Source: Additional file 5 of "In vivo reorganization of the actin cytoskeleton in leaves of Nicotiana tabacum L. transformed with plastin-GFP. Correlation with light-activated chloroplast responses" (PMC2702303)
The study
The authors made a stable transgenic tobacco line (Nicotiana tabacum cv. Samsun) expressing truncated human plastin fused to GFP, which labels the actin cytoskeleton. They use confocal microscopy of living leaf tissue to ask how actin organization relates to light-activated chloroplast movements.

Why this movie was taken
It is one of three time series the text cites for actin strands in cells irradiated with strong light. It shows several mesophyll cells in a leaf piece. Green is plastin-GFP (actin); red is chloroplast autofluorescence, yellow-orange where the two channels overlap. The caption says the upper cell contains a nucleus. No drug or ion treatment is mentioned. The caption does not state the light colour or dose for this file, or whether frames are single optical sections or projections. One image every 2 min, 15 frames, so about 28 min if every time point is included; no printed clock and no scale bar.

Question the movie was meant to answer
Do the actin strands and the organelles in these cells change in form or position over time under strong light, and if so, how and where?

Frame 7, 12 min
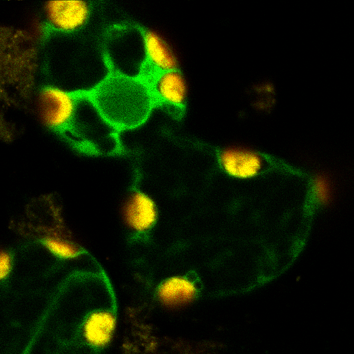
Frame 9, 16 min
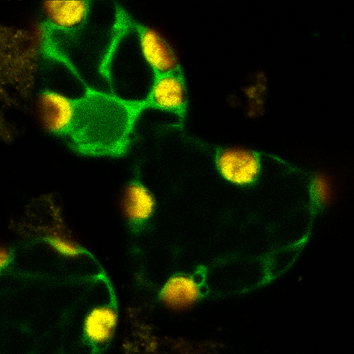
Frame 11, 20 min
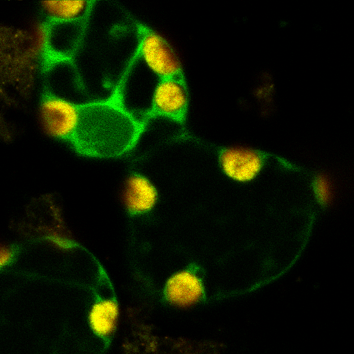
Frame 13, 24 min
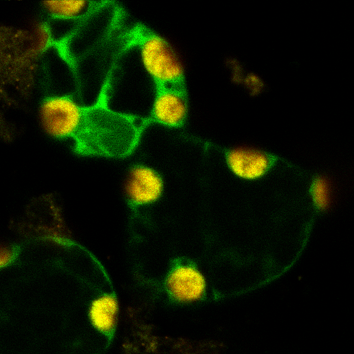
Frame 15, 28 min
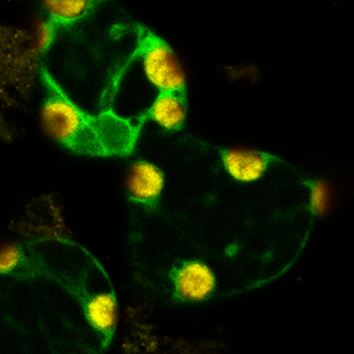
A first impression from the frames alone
A straight plastin-GFP line divides the nuclear profile into two equally bright compartments. Seen: at 22 min the nucleus has one smooth profile. Streaks cover its chloroplast-side half at 24 min, a sharp line crosses it at 26 min, and by 28 min the line runs from the lower wall past the chloroplast into the strand reaching the side wall. The signal is similar on both sides of the line and far above the vacuole. Inference: a tensioned actin bundle may press a groove into the nucleus or run through a nuclear-envelope invagination. If only the polygonal compartment is nucleus, its section has shrunk by about half in 6 min, through deformation, rotation or a change of depth. Streaks on the same side at 14-16 min suggest bundles were already near that face.

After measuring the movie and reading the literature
Bright actin line across one nucleus's profile
In one leaf cell, over the last minutes of the movie, a bright actin line comes to cross the outline of the nucleus, but one image plane cannot show whether it dents the nucleus, lies on it or borders it, and actin lying in grooves of plant nuclei is already known.

The decisive tests (depth stack, envelope or histone marker, cutting the bundle) are absent, and only one nucleus in one movie is involved. What follows claims no more than that.

In this tobacco cell the nucleus moves to the lower wall and settles beside a chloroplast. At 22 min it is one profile. At 24 min streaks cover its chloroplast-side half, at 26 min a sharp plastin-GFP line crosses it, and at 28 min the line lies within a pixel or two of the same place. Relative ridge strength rises from at most 0.021 in frames 3-12 to 0.042-0.077 in frames 13-15. The line is therefore real, in 2 of 15 frames clearly. The lower-left pocket is close to the right compartment in brightness, 93 and 92 at 28 min, 94 and 85 at 26 min.

Several measurements went against a simple 'divided nucleus'. Right beside the line at 26 min the sides differ, 113 and 83. The pocket at 28 min is rougher than nucleoplasm. The right compartment has a bright rim all round, as a complete nucleus would. Its area loss depends on threshold, and the total non-vacuolar area falls about 20%, which suggests a change of section rather than only a crease (inference). Chloroplast sections stay about the same size, so the stage did not jump.

I favour actin at the nuclear surface caught by a grazing section, about 75%, flat (45%) or in a groove (30%); a cytoplasmic pocket beside the nucleus is about 20%. Streaks on the same side in 4 of 5 earlier frames fit a grazed face. Additional file 6 helps most: in captioned single scans of one other cell the nucleus is smooth in one panel and crossed by bright lines in another. Files 7E and 7B probably show two more. Cause and tension are untested.

The paper notes the nuclear movement in this movie but not the line; Figure 3 plots bundle thickness only. The nearest paper opened, a review, reports F-actin in nuclear grooves in onion and grooves in cultured tobacco cells; another cites actin bundles in grooves of tobacco nuclei. Both credit a 2000 study that I could not open. Strong-light movement of mesophyll nuclei with chloroplasts is also known. What remains new is one mesophyll nucleus showing such a line appear within minutes, with its nature unresolved. The finding is real and of modest interest.

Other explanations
1. The left pocket is cytoplasm between nucleus, wall and chloroplast, and the line is the nuclear edge (about 20%, raised after the recheck). For: right compartment has a bright rim in 12 of 12 directions in frame 15 (135-211 against about 90 inside); frame 15 pocket is rougher, and 26-min flanks unequal. Against: pocket median close to nucleoplasm and half that of nearby cytoplasm; it sits where nucleus was at 22 min. Partial volume could mimic this.
2. Strong form of the reader's idea, a tensioned bundle cleaving the nucleus (about 12%, inside the 30% groove share). For: line, notch. Against: no z, no force test, similar lines in Additional file 6C.
3. Maximum projection laying a cortical bundle over the nucleus (about 15%, a display route inside the flat-overlay share). For: Methods say maximum z-projections for all images. Against: Additional file 6 is captioned single scans, and this movie's dark vacuoles and thin walls look like single sections.
4. Intranuclear rod or new wall (under 3%). Against: the line joins cytoplasm at both ends; no division stages seen.
5. Noise, codec or repeated frames (under 2%).

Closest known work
- PMC8222917 (opened), nearest opened: review stating that F-actin is present in nuclear grooves and surrounds the nucleus in onion, and that grooves and invaginations occur in cultured tobacco cells (citing Collings et al. 2000). Same: actin in nuclear grooves. Different, and all that is left as new: a mesophyll cell, strong light, and appearance within minutes, in 1 nucleus.
- PMC102228 (Collings et al. 2000): tried, not in the open collection; known only through citing papers.
- PMC2504477 (opened): rods in or at the nucleus compared with 'actin bundles that were observed in grooves and invaginations of tobacco nuclei'. Different: myosin-head probe, onion epidermis; no line formation over time in passages read.
- PMC4911103 (opened): strong blue light moves Arabidopsis mesophyll nuclei with attached chloroplasts. Different: no line across the nucleus in passages read.
- PMC2702303 (source, opened): as above.

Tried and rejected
- Focus jump as sole cause: same-cell chloroplast areas roughly steady; rolling of the nucleus not excluded.
- Duplicate or spliced frames: rejected.
- Frame 15 averaging as origin of the line: rejected, frame 14 has normal noise.
- Nuclear shrinkage: size of change is threshold dependent, so not claimed.
- Flatness of the pocket as proof that it is nucleus: tested, did not support it.
- Repeat in S3 and S4: no identifiable nuclei.
- Drift by debris: one patch static, the other followed a moving chloroplast and was discarded.

